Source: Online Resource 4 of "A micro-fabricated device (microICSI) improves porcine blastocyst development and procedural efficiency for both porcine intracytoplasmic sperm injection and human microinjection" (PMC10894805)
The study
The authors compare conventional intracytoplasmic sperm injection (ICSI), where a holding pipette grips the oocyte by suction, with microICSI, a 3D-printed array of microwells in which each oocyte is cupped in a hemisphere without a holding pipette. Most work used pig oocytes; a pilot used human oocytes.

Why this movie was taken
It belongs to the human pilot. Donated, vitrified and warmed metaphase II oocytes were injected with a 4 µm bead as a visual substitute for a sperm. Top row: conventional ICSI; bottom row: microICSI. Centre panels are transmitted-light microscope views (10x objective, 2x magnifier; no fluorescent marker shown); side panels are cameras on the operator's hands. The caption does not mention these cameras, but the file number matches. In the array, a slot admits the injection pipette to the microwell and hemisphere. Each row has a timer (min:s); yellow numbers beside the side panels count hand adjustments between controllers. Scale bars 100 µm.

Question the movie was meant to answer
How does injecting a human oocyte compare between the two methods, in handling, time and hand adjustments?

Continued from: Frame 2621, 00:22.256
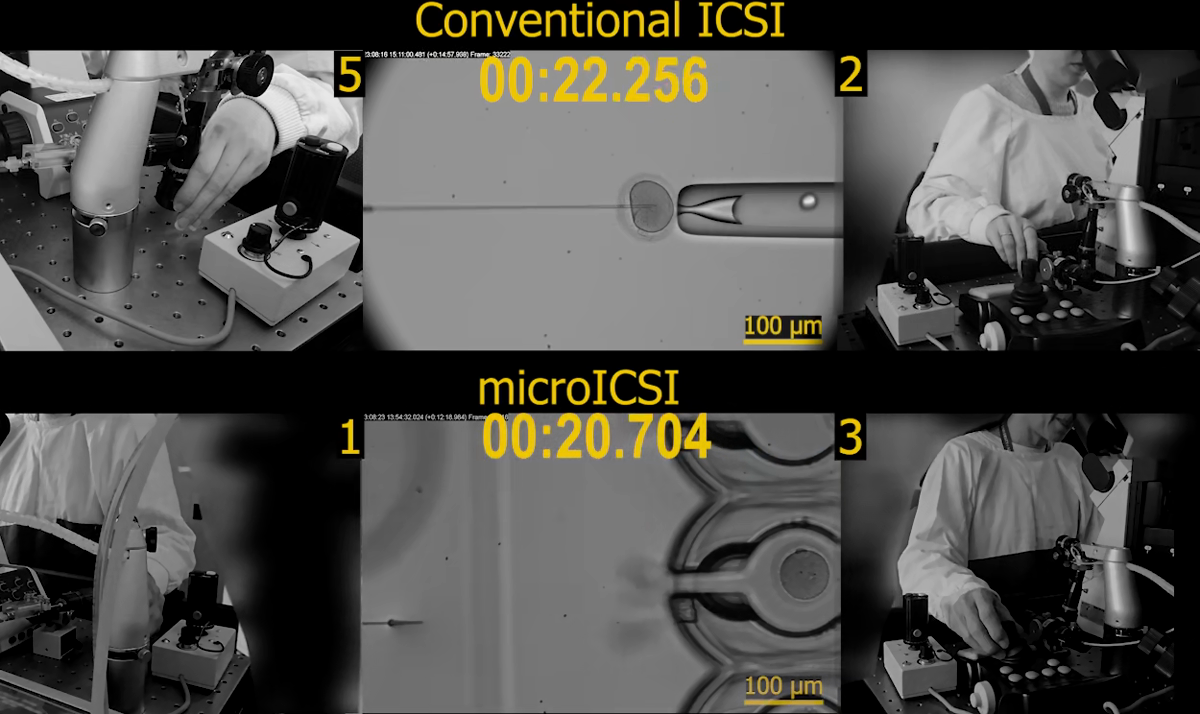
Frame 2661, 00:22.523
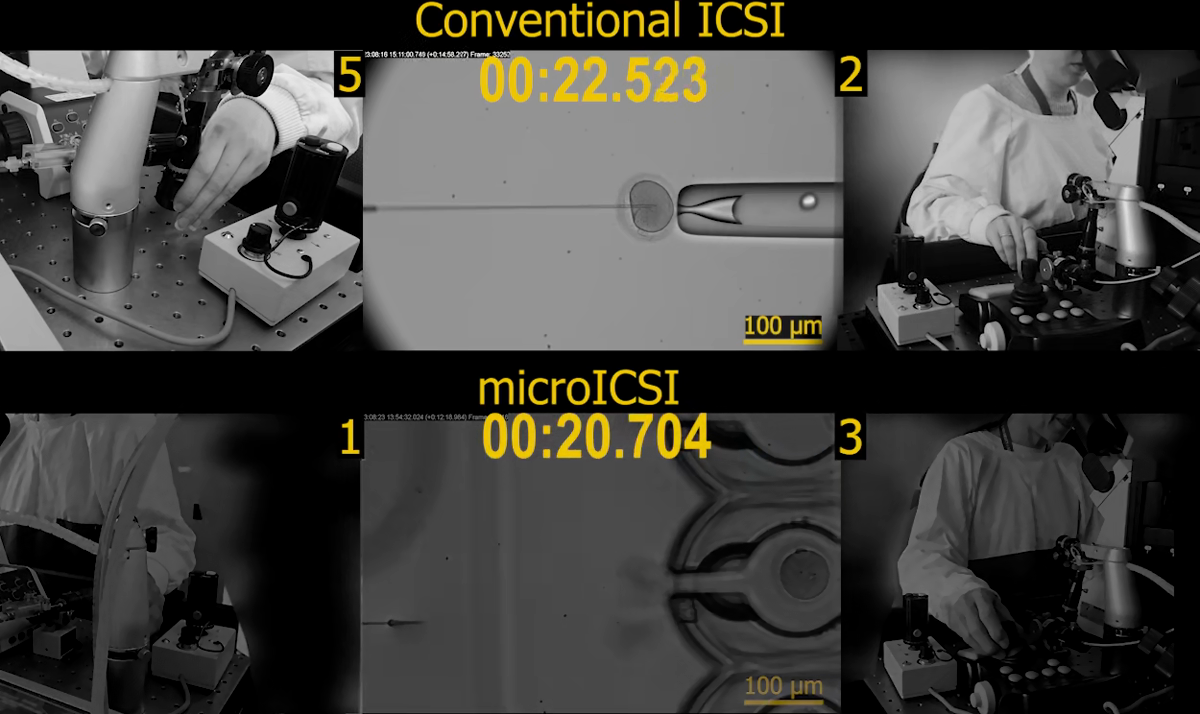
In conventional ICSI the bead re-enters the egg inside the needle. Over this quarter second it passes from the zona into the part of the shaft that lies within the ooplasm, as the operator slowly expels the fluid drawn up earlier. The egg itself does not respond: the near face stays flat around the shaft, and the far side remains drawn toward the holding pipette, whose fluid interface barely moves. A steady shape during slow inflow fits ooplasm returning through an already broken membrane rather than a stretched oolemma being inflated, but the membrane itself is not resolved. The bead has not yet left the needle. Counters hold at 5 and 2.

In microICSI the injected egg is held on the stopped final image, which is only fading, so nothing further can be learned about its recovery.

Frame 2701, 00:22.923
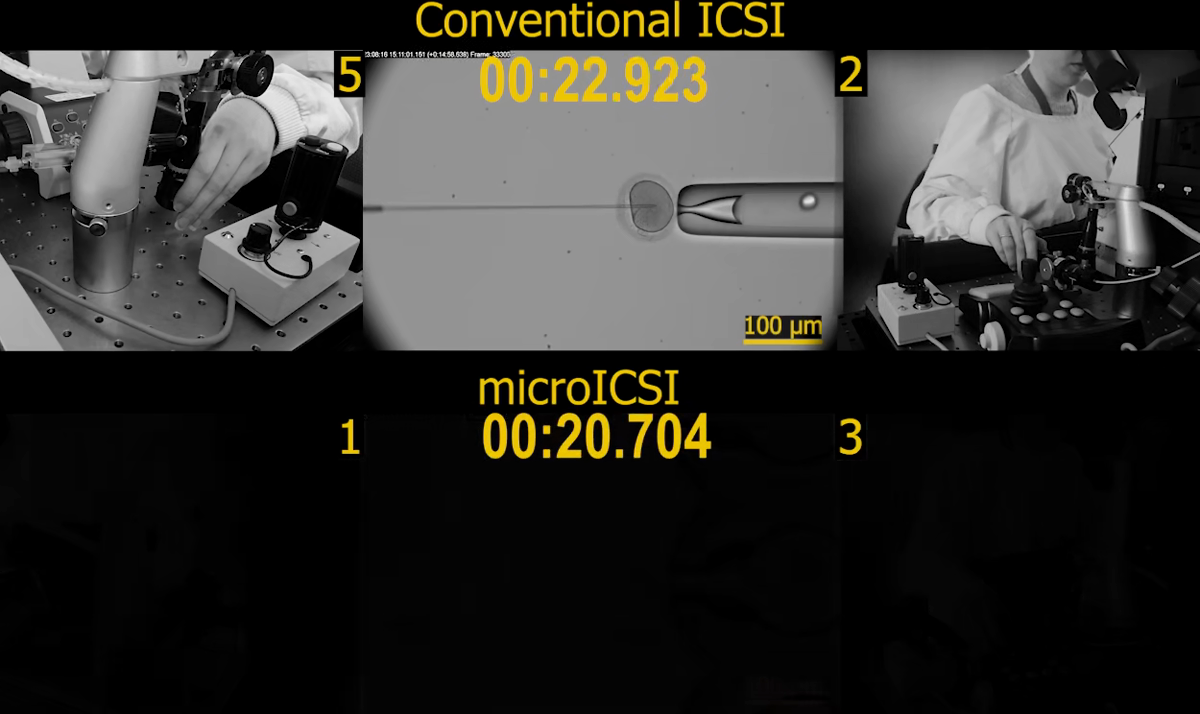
In conventional ICSI the bead reaches the needle's tip deep in the ooplasm. It travels the last stretch of shaft inside the egg over about 0.4 s, and the tip darkens as it arrives. The egg still does not recoil or round: its near face stays flat and its far side remains drawn toward the holding pipette. The needle tip lies past the middle of the ooplasm, well clear of the probable polar body at the egg's lower side, so the usual spindle position is off the path. Release from the needle is not yet visible.

The microICSI image has now faded out, so its egg offers no further evidence. Conventional ICSI has run about 2.2 seconds past the microICSI stop time, with seven adjustments against four and its bead still in the needle. With one egg shown per method, that illustrates the handling difference without establishing its typical size.

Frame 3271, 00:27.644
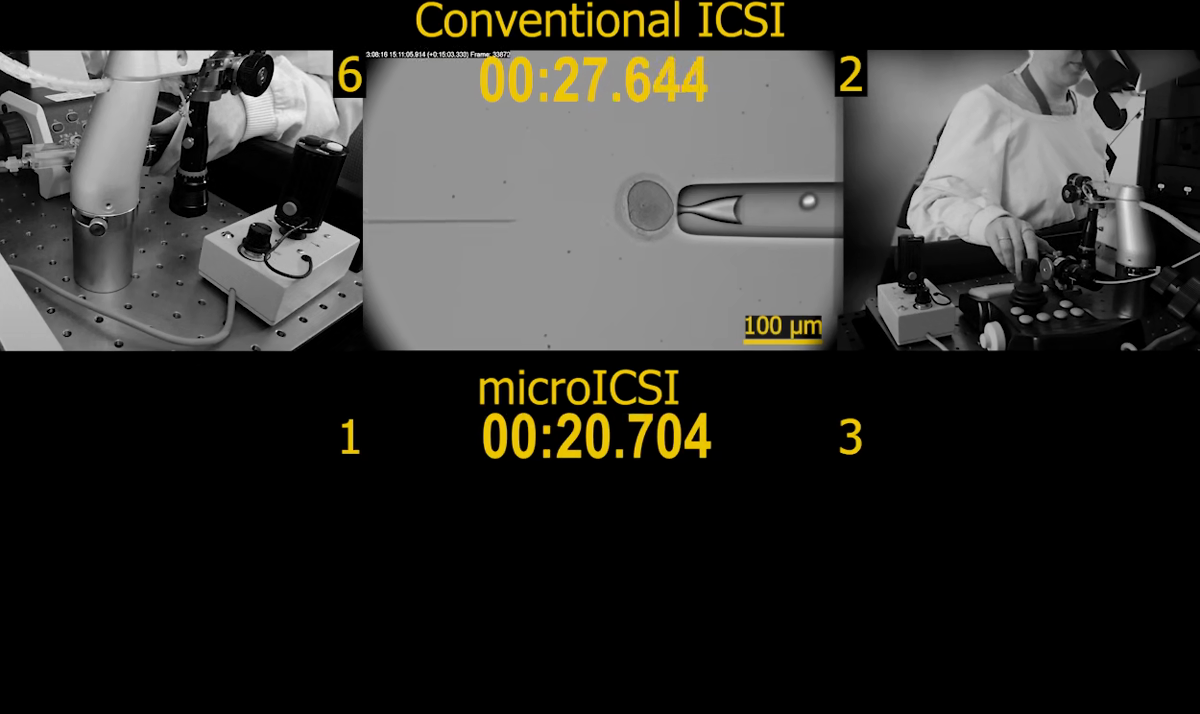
In conventional ICSI the bead is left in the ooplasm and the egg comes off the needle. The bead appears at the tip from about 23.3 s and separates from it as the needle backs out from about 23.8 s. The needle clears the zona by about 25.7 s, then drops below the injection axis. The bead stays behind as a dark spot with a bright halo, absent before injection, so delivery is visible and the oolemma has very probably been broken. The ooplasm fills out slightly while the needle starts back, then stops: at the end it is still about a tenth shorter along the needle axis than across it. No collapse or leakage is visible.

The egg stays beside the holding pipette instead of following the needle, as the cupped egg did. Its ooplasm is drawn to a blunt point facing the pipette's mouth, so suction is resisting the pull and also helping to keep the egg out of round. The operator's left hand then changes controllers at 27.2 s, raising the counts to 6 and 2, probably to release suction. That makes eight adjustments against four, with the timer still running.

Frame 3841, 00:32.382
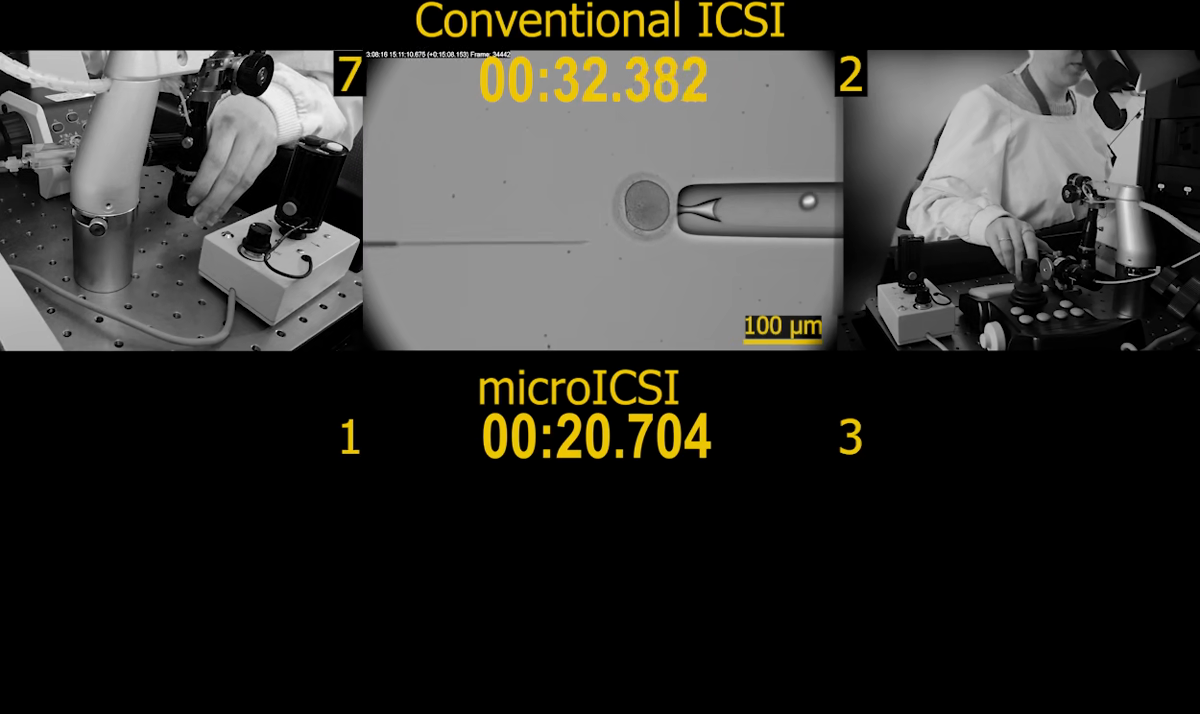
In conventional ICSI the egg is let go by the holding pipette. The fluid interface inside the pipette creeps back toward its mouth between about 28.5 and 31 s, so suction is being eased or reversed, and the egg drifts away by about a twentieth of its width over the same period. This supports the reading that the last change of controllers was for release. The egg then stops with its zona still close to the mouth; slight adhesion or simply still medium could keep it there.

The ooplasm loses the point that faced the mouth and becomes slightly flat there instead, which shows that suction had been pulling it. It does not round up otherwise: the needle-side face stays flat, and the ooplasm is still about an eighth out of round nearly seven seconds after the needle left. Slow cortical and cytoplasmic relaxation or a lasting set from the injection could explain that. The bead keeps its place in the ooplasm, with no visible leakage.

The operator then returns to the needle's controller, and the needle drops and advances toward the egg's lower flank, probably to nudge it off. Counters reach 7 and 2, nine adjustments against four, already 11.7 s beyond the microICSI stop time.

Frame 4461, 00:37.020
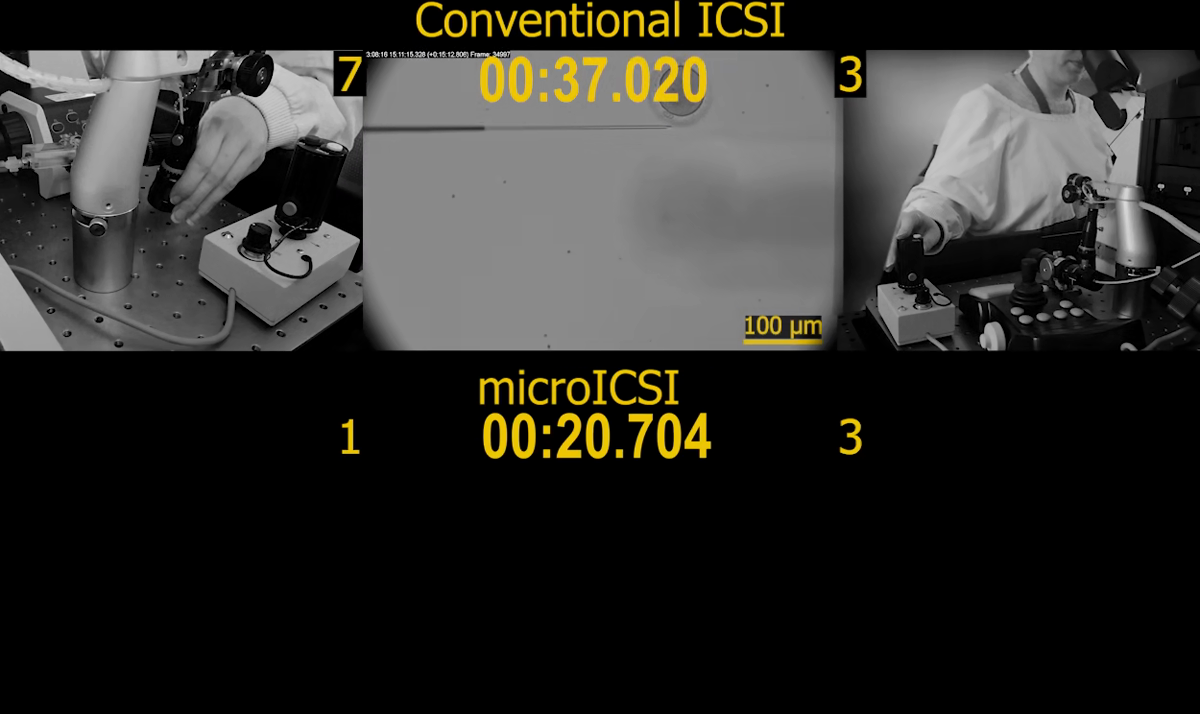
In conventional ICSI the egg is fully separated from the holding pipette. The needle slides beneath its lower flank and sweeps it sideways by more than an egg diameter, mostly between about 34 and 35 s. The zona and the ooplasm's lower edge dent briefly before the egg comes free, then recover as it moves. No zona stretching or recoil is seen at the mouth, so suction had been released and any remaining adhesion was weak.

The ooplasm keeps its flat face through the sweep, and the bead stays visible inside it until the timer hides it. The absence of collapse or leakage fits a resealed oolemma, but cannot show survival.

The operator then changes controllers at about 36 s, and the holding pipette leaves the focal plane, probably lifted clear, while egg and needle stay in focus. MicroICSI needed no such step. Counters reach 7 and 3, ten adjustments against four, and the timer is 16.3 s beyond the microICSI stop.

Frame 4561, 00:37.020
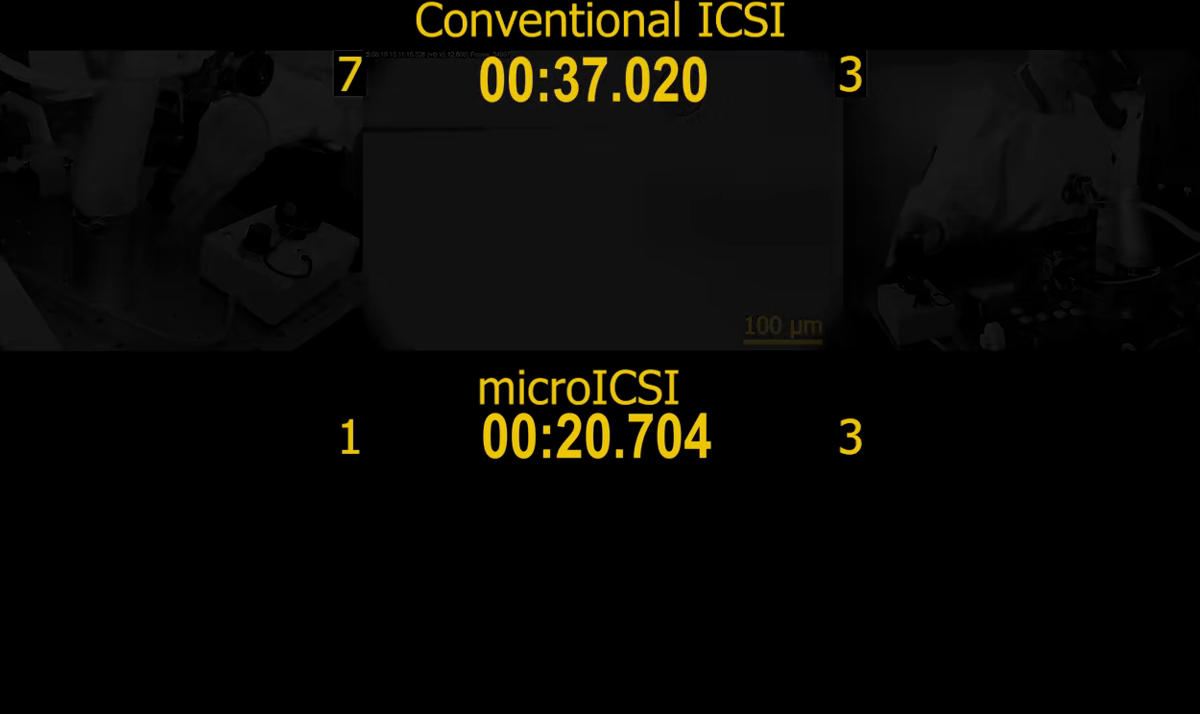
The conventional ICSI egg does not visibly change: it stays beside the needle, released from the holding pipette, on a stopped final image that is only fading. A still image adds nothing about membrane resealing or recovery.

Conventional ICSI therefore ends at 37.020 s with ten hand adjustments, against 20.704 s and four for microICSI, about 44% less time. Both counts start from 1 and 1, so eight changes were made during the conventional sequence and two during microICSI. The puncture itself followed the same order in both: zona, oolemma with aspiration, bead return, withdrawal. Much of the difference lies in capturing, releasing and pushing the egg away from a suction pipette. The cup needs no suction, although its egg had to be pushed in, then freed from the needle by the slot wall and nudged off that wall.

With one egg per method and a dissolve in the microICSI recording, the typical saving remains open. Both eggs kept their bead and neither visibly collapsed or leaked. Oolemma rupture is strongly implied rather than seen, survival is not tested, and a bead cannot test fertilisation.

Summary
A metaphase II egg yields to a needle in two layers. The zona resists, then gives way abruptly and grips the shaft; the compliant oolemma stretches into a funnel around the needle and probably breaks only when ooplasm is aspirated. Injection needs counterforce against push, then resistance to pull.

In microICSI, the needle pushed one egg into its cup by about 4 s. After a dissolve (5.8–6.2 s) the cupped egg, perhaps another one, was injected. It dented by a fifth of its ooplasm diameter, and the zona gave way at about 9.1–9.4 s. The bead shot back up the needle at 10.5 s and was returned to the ooplasm by 13.9 s. The egg then followed the retreating needle out of its cup, was stripped off by the slot wall at about 18 s as the array moved, and was nudged free before the timer stopped at 20.7 s.

In conventional ICSI, suction captured the egg at about 3 s. The zona gave way at 16.05 s, the bead was drawn back fastest at 18.6–19.2 s, returned to the tip by 22.9 s and left in the ooplasm at about 23.8 s. The needle cleared the egg by 25.7 s, suction was eased at 28.5–31 s, and the needle swept the egg away at 34–35 s. Neither egg visibly collapsed or leaked.

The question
Partly answered. For these single examples, microICSI took 20.704 s and four counted hand adjustments (1 and 3), against 37.020 s and ten (7 and 3), about 44% less time. The final frame shows both totals. The 10.978 and 19.119 s frames show cup, slot and well replacing the holding pipette's support; 27.644 s and later show conventional ICSI still releasing its egg. Much of the saving came from simpler capture and release, but the cup did not stop withdrawal drag. One egg per method and the microICSI edit leave the typical saving open. Bead delivery is visible in both; oolemma rupture is strongly implied; survival and fertilisation are not shown.

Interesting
First, the cupped egg followed the needle, whereas the egg at the holding pipette stayed. Cupped pig eggs in two companion movies follow the needle to the slot too, so drag is not peculiar to this warmed human egg. Zona grip on the shaft is the likely cause, and suction is what resists it. Measuring withdrawal force with and without suction, and after brief zona digestion, would test it.

Second, the bead acts as a tracer of ooplasm flow. It moved back about three ooplasm diameters in microICSI and two in conventional ICSI before returning, with an abrupt acceleration in each. I read the acceleration as membrane rupture, but a change in applied suction could mimic it. High-speed imaging with a membrane dye and a pressure record would separate these.

Third, the microICSI egg was as round after injection as before, while the conventional egg kept a flat face, still about an eighth out of round nearly seven seconds after the needle left. Suction explains the point it formed at the mouth, but not the flat needle side, which outlasted release. Different oolemma mechanics between two eggs is an equally good guess. Following the shape of many eggs for minutes, with mild actin inhibition, would test it.

